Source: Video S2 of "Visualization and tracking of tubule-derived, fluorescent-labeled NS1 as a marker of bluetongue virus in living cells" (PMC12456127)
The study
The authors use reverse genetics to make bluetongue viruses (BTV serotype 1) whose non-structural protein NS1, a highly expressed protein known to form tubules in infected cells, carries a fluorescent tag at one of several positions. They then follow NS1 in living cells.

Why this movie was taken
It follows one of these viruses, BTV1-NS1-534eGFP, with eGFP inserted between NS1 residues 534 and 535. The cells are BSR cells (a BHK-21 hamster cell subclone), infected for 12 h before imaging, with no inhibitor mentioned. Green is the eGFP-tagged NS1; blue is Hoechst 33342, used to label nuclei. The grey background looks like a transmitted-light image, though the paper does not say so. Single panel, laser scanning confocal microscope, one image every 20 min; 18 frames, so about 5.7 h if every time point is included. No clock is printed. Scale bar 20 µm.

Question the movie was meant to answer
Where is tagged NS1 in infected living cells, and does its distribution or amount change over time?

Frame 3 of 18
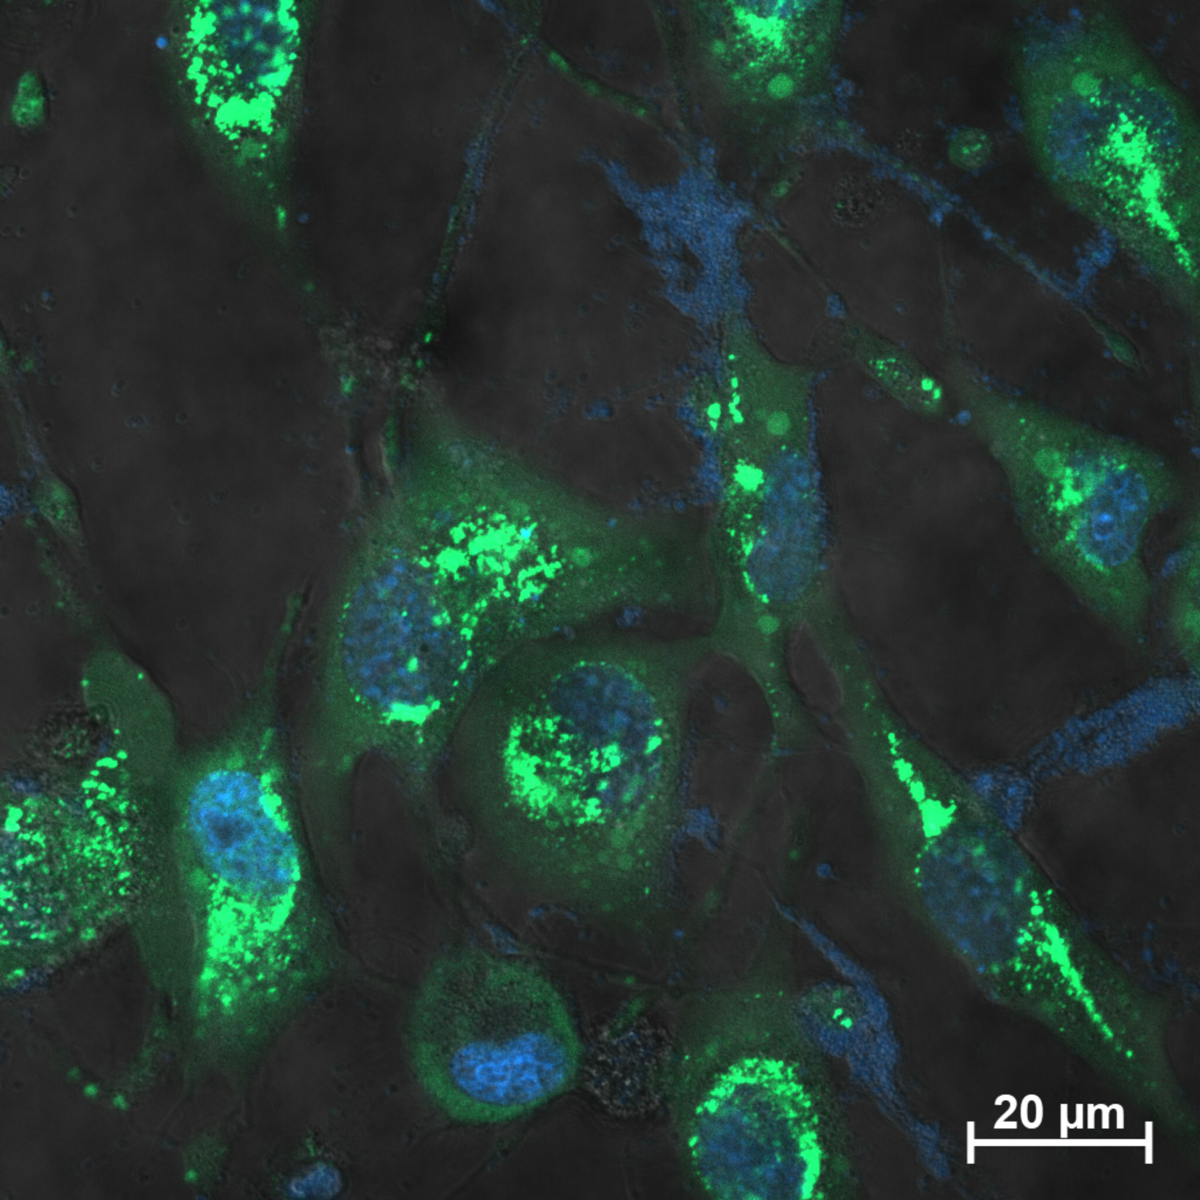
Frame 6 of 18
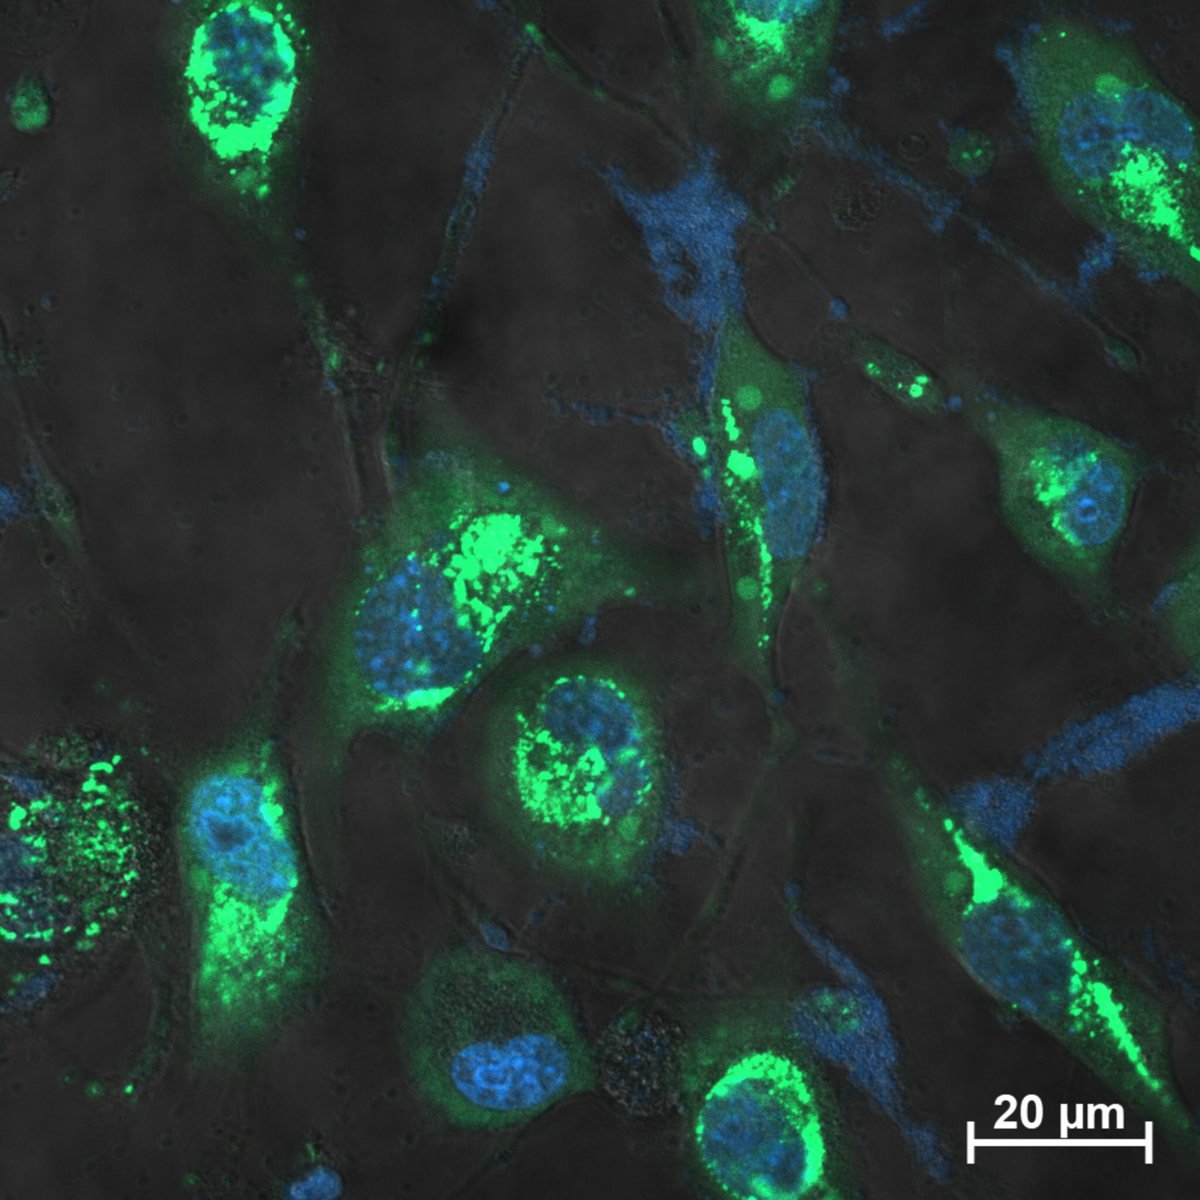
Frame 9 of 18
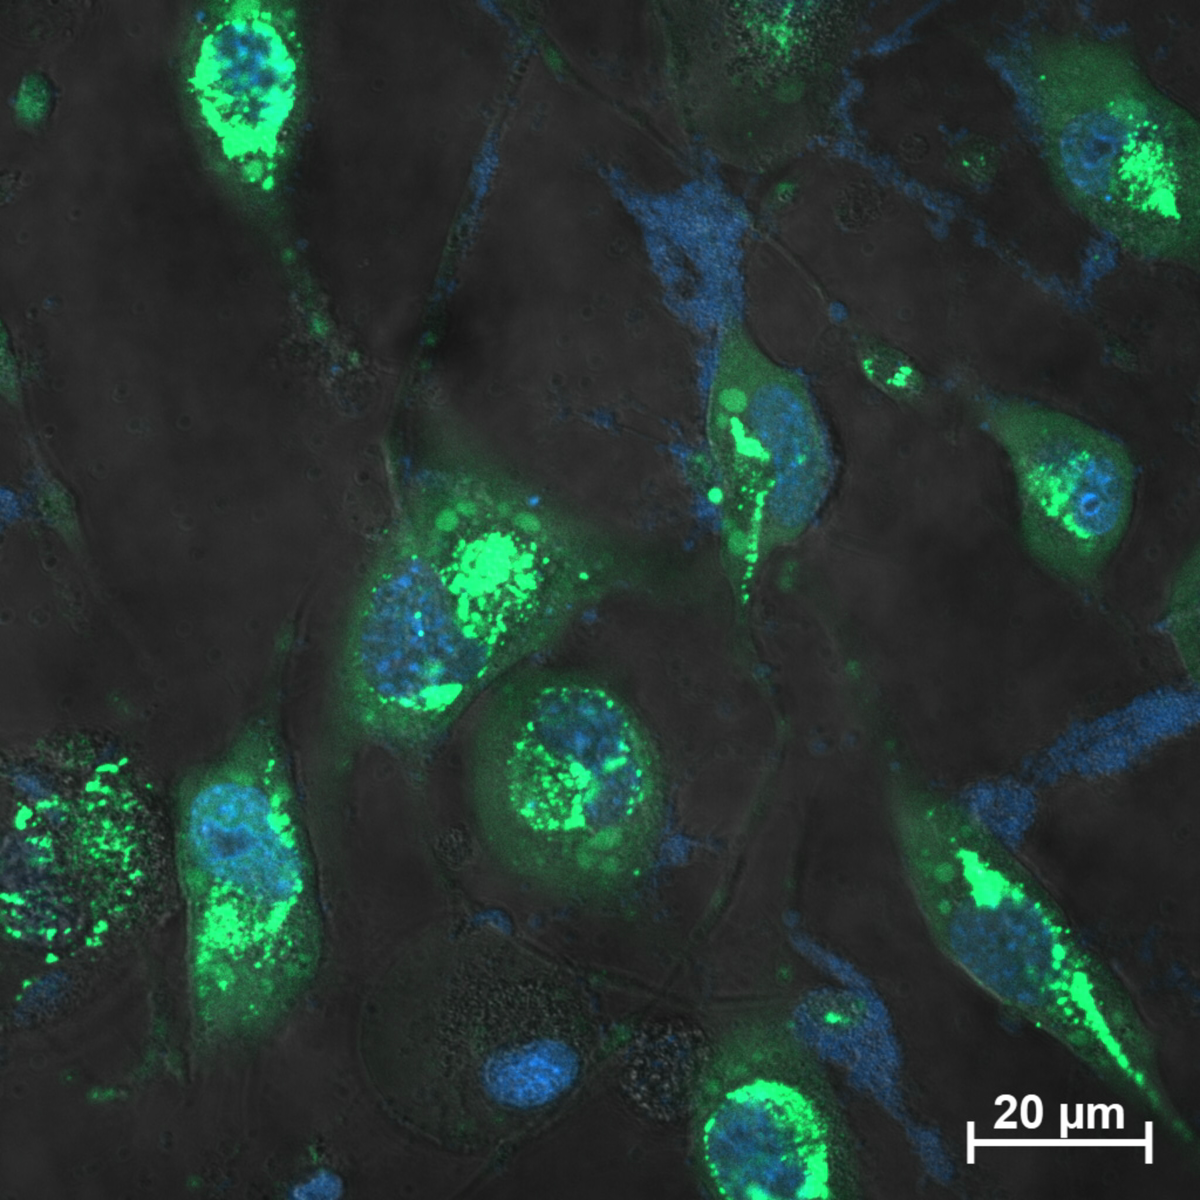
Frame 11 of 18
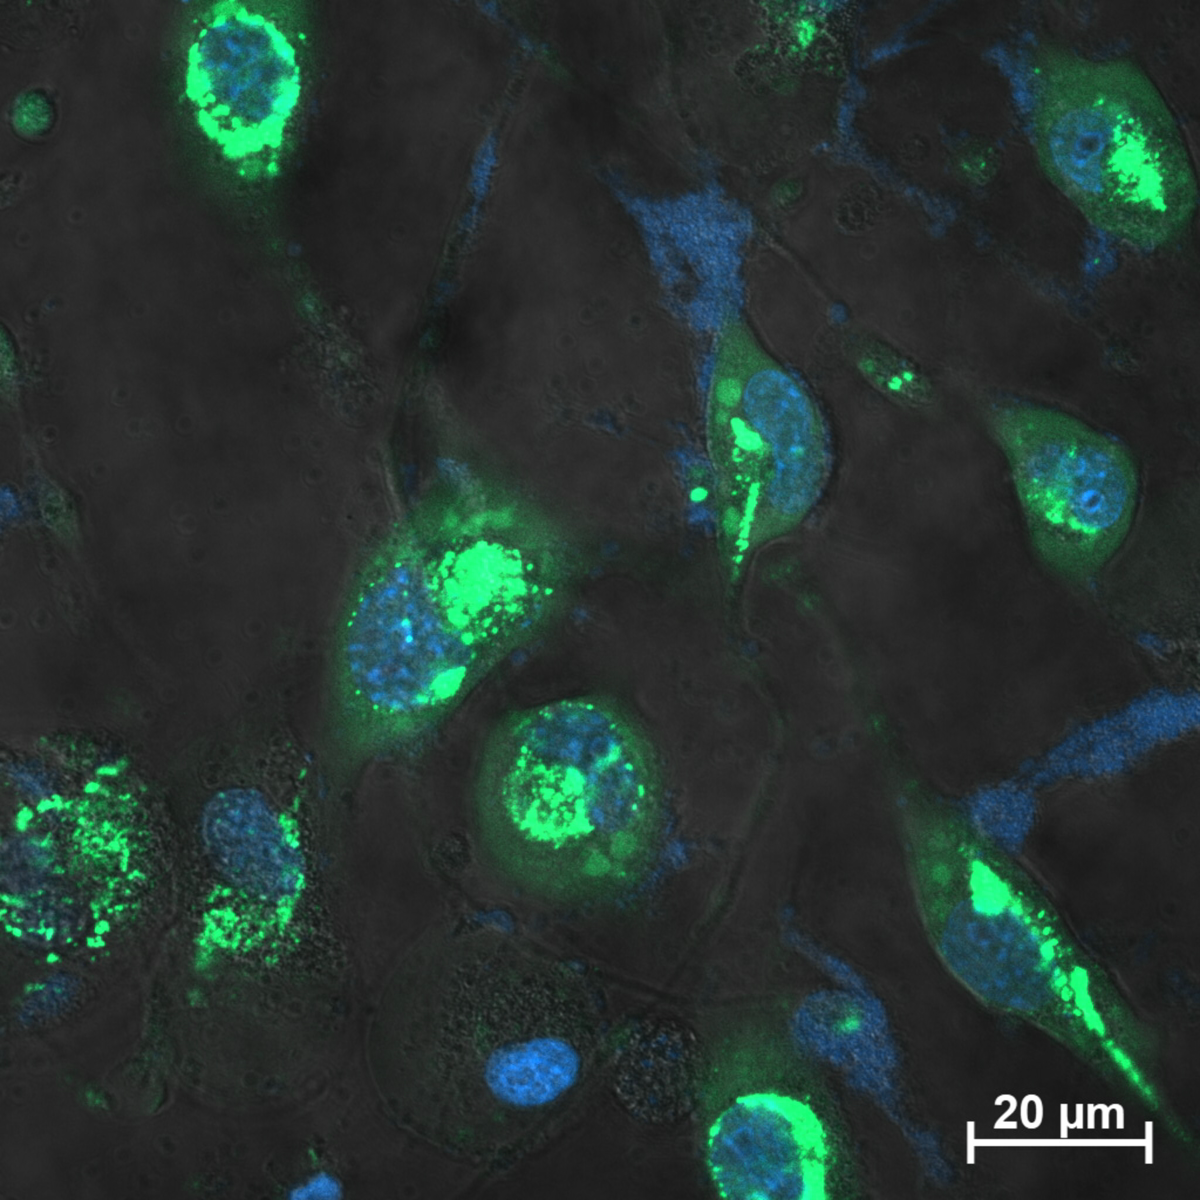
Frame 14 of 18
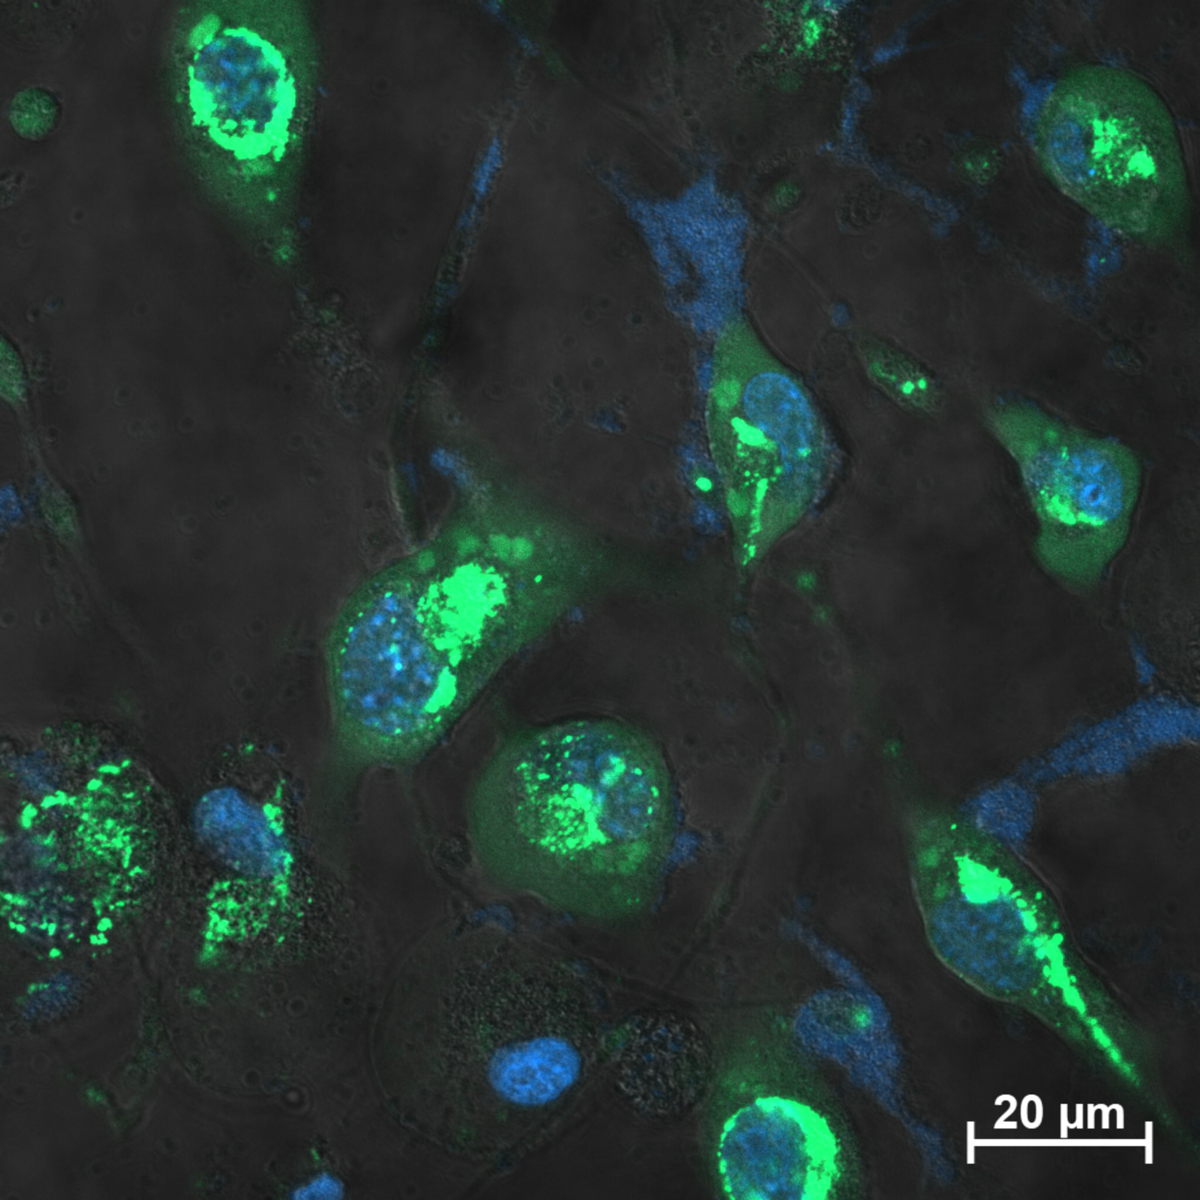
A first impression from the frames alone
Smooth round NS1 bodies seem to disappear with swelling or haze loss, while irregular clusters partly persist. In the frame 8-9 close-ups, the lower cytoplasm of this cell holds several smooth bodies of intermediate brightness. In frame 10 the cell is swollen but keeps most of its haze, and that region looks almost homogeneous. Part of the irregular clustered NS1 survives even the rupture seen by frame 11. The upper-margin cell also shows smooth bodies early, and they are not evident after its haze goes. Inference: the bodies may be reversible condensates that dissolve when water or ion influx dilutes the cytoplasm, making a third physical state of NS1 besides haze and insoluble clusters. Orbivirus NS2 inclusion bodies are liquid-like in other work, so these could also be NS1 partitioned into such bodies. A focus change in the swelling cell is the main alternative.

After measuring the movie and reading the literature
Most soft NS1 bodies vanish; the largest survives
In four bluetongue-infected cells that lost their contents, most hand-picked soft round bodies of the viral protein NS1 could no longer be found afterwards, but two of twelve clearly remained, including the largest, which dimmed by about 70% yet stayed visible for three hours, so simple dissolving does not explain them all.

The test this claim needs, a z-stack through rupture with NS2 and membrane markers, does not exist here: the Methods describe images every 20 minutes. Whether a lost body dissolved, burst or left the plane is therefore untested.

The first reader noticed soft, round NS1 bodies, distinct from haze and irregular clusters, and thought they dissolve as dying cells swell. The bodies are real in several cells. I followed twelve, hand-picked, in four cells that lost their haze. Seven were not found afterwards, three were unclear and two clearly remained. So disappearance is common, but not general.

The best exception is the supporting case itself. The largest body in the upper-margin cell dims from 91 to 31 at its centre as the haze collapses between frames 8 and 9, then settles at 13-28. Its outline remains for three hours, with a radius that falls only from 12-13 to 10-11 pixels. It stands above random places in the emptied cytoplasm, weakly in frame 12, borderline in frame 10 on a second test, and is plain when brightened. Yet a neighbour that began with equal contrast falls below the random level, which counts against any rule that soft bodies survive.

In the named bright-nucleus cell, four bodies lose roughly 35-50% of contrast at frame 10 and two do not. Haze rises and nuclear Hoechst falls by a third while a neighbour is stable, although nuclear sharpness holds. Thickness or plane change is the likeliest cause, but partial dissolution is not excluded. One body then survives rupture to frame 17. Irregular clusters partly survive, as reported.

For the two survivors I favour a lasting body from which part of the NS1 escapes with the soluble pool. The dimming, outline and timing are seen; loose binding is inferred. NS2 inclusion bodies are a candidate, being liquid-like in these cells and present in micrographs of this virus, but nothing labels them here. Leaking vesicles are a live alternative. Dissolving-and-reforming, as rabies Negri bodies do, is contradicted for the largest body unless it happened between frames, and no reversal is seen anywhere.

The other three movies hold no comparable case. The paper shows clusters and haze, marks clustering from this movie and interprets tubules and monomer; its supplement holds only legends. It does not mention these bodies in what I read.

The finding is modest: a mixed fate, with one clean survivor, in one movie.

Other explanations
1. Reversible condensates dissolving on dilution (first reader): about 20% for the lost bodies, under 10% for all. For: 7 of 12 lost; four bodies in the bright-nucleus cell lose about 35-50% of contrast before rupture; upper-right body turns ragged before haze loss. Against: 2 of 12 persist, including the largest. Reversal is never seen.
2. Bodies moving out of plane, or hidden by thicker cytoplasm, during swelling: about 45% for the lost bodies. For: haze up and Hoechst down at frame 10; cells spread and internal structures shift at rupture. Against: nuclear sharpness did not fall. Poor for the large body, which dims while its size hardly changes.
3. Membrane-bound compartment that bursts or leaks in some bodies and not others: about 20%. For: mixed fates. Against (weak): no refractile edge at the ghost. No marker with this virus.
4. Dense and loose bodies as two kinds, only dense or large ones surviving: about 25%, overlapping with the preferred reading. For: the largest survives. Against: B is not large, n = 2.
5. Bleaching or gain change: about 3%; other cells keep haze across frames 8-10.
6. Ghost is an out-of-focus cluster or autofluorescence: about 7%; round outline continuous with the earlier body.

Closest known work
Nearest opened: PMC9638936 (passages): BTV NS2 forms liquid-like inclusion bodies in BSR cells, dissolved reversibly by 1,6-hexanediol and recovering after bleaching. Same: virus, cell line, round cytoplasmic bodies. Different: NS2, not NS1; no fate at cell rupture in the passages read. Left as new: only that 2 of 12 NS1-eGFP soft bodies outlast haze loss, one with a measured dimming.
PMC5498545 (passages): rabies Negri bodies in BSR cells vanish completely on hypotonic shock and reform in 10-15 min. The first reader's behaviour in another virus; the large body here does not follow it, though 20-min sampling could miss vanish-and-reform.
PMC7150864 (opened): BTV protein and inclusion-body localisation; keyword NS1 returned only the introduction.
PMC4938178 (passages): NS2 phosphorylation and inclusion bodies; nothing found on NS1 partitioning or lysis.
PMC11392044, PMC9655878 (not opened; abstracts): osmotically sensitive condensates.
Source: PMC12456127; its introduction cites NS1 antibody reacting with particles near inclusion bodies.

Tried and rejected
My first draft's wider claim that soft bodies generally persist: withdrawn after the 12-body count. Total dissolution in the upper-margin cell: rejected for its largest body, not for its three smaller ones. Automatic blob finding in the upper-right and centre cells: contaminated by clusters. First collapsed cell: blob peaks 114, 91, 66 in frames 3-5, then 158, not separable from moving clusters. NS1-poor zone in S3: opposite contrast. One movie name mistyped and refused.

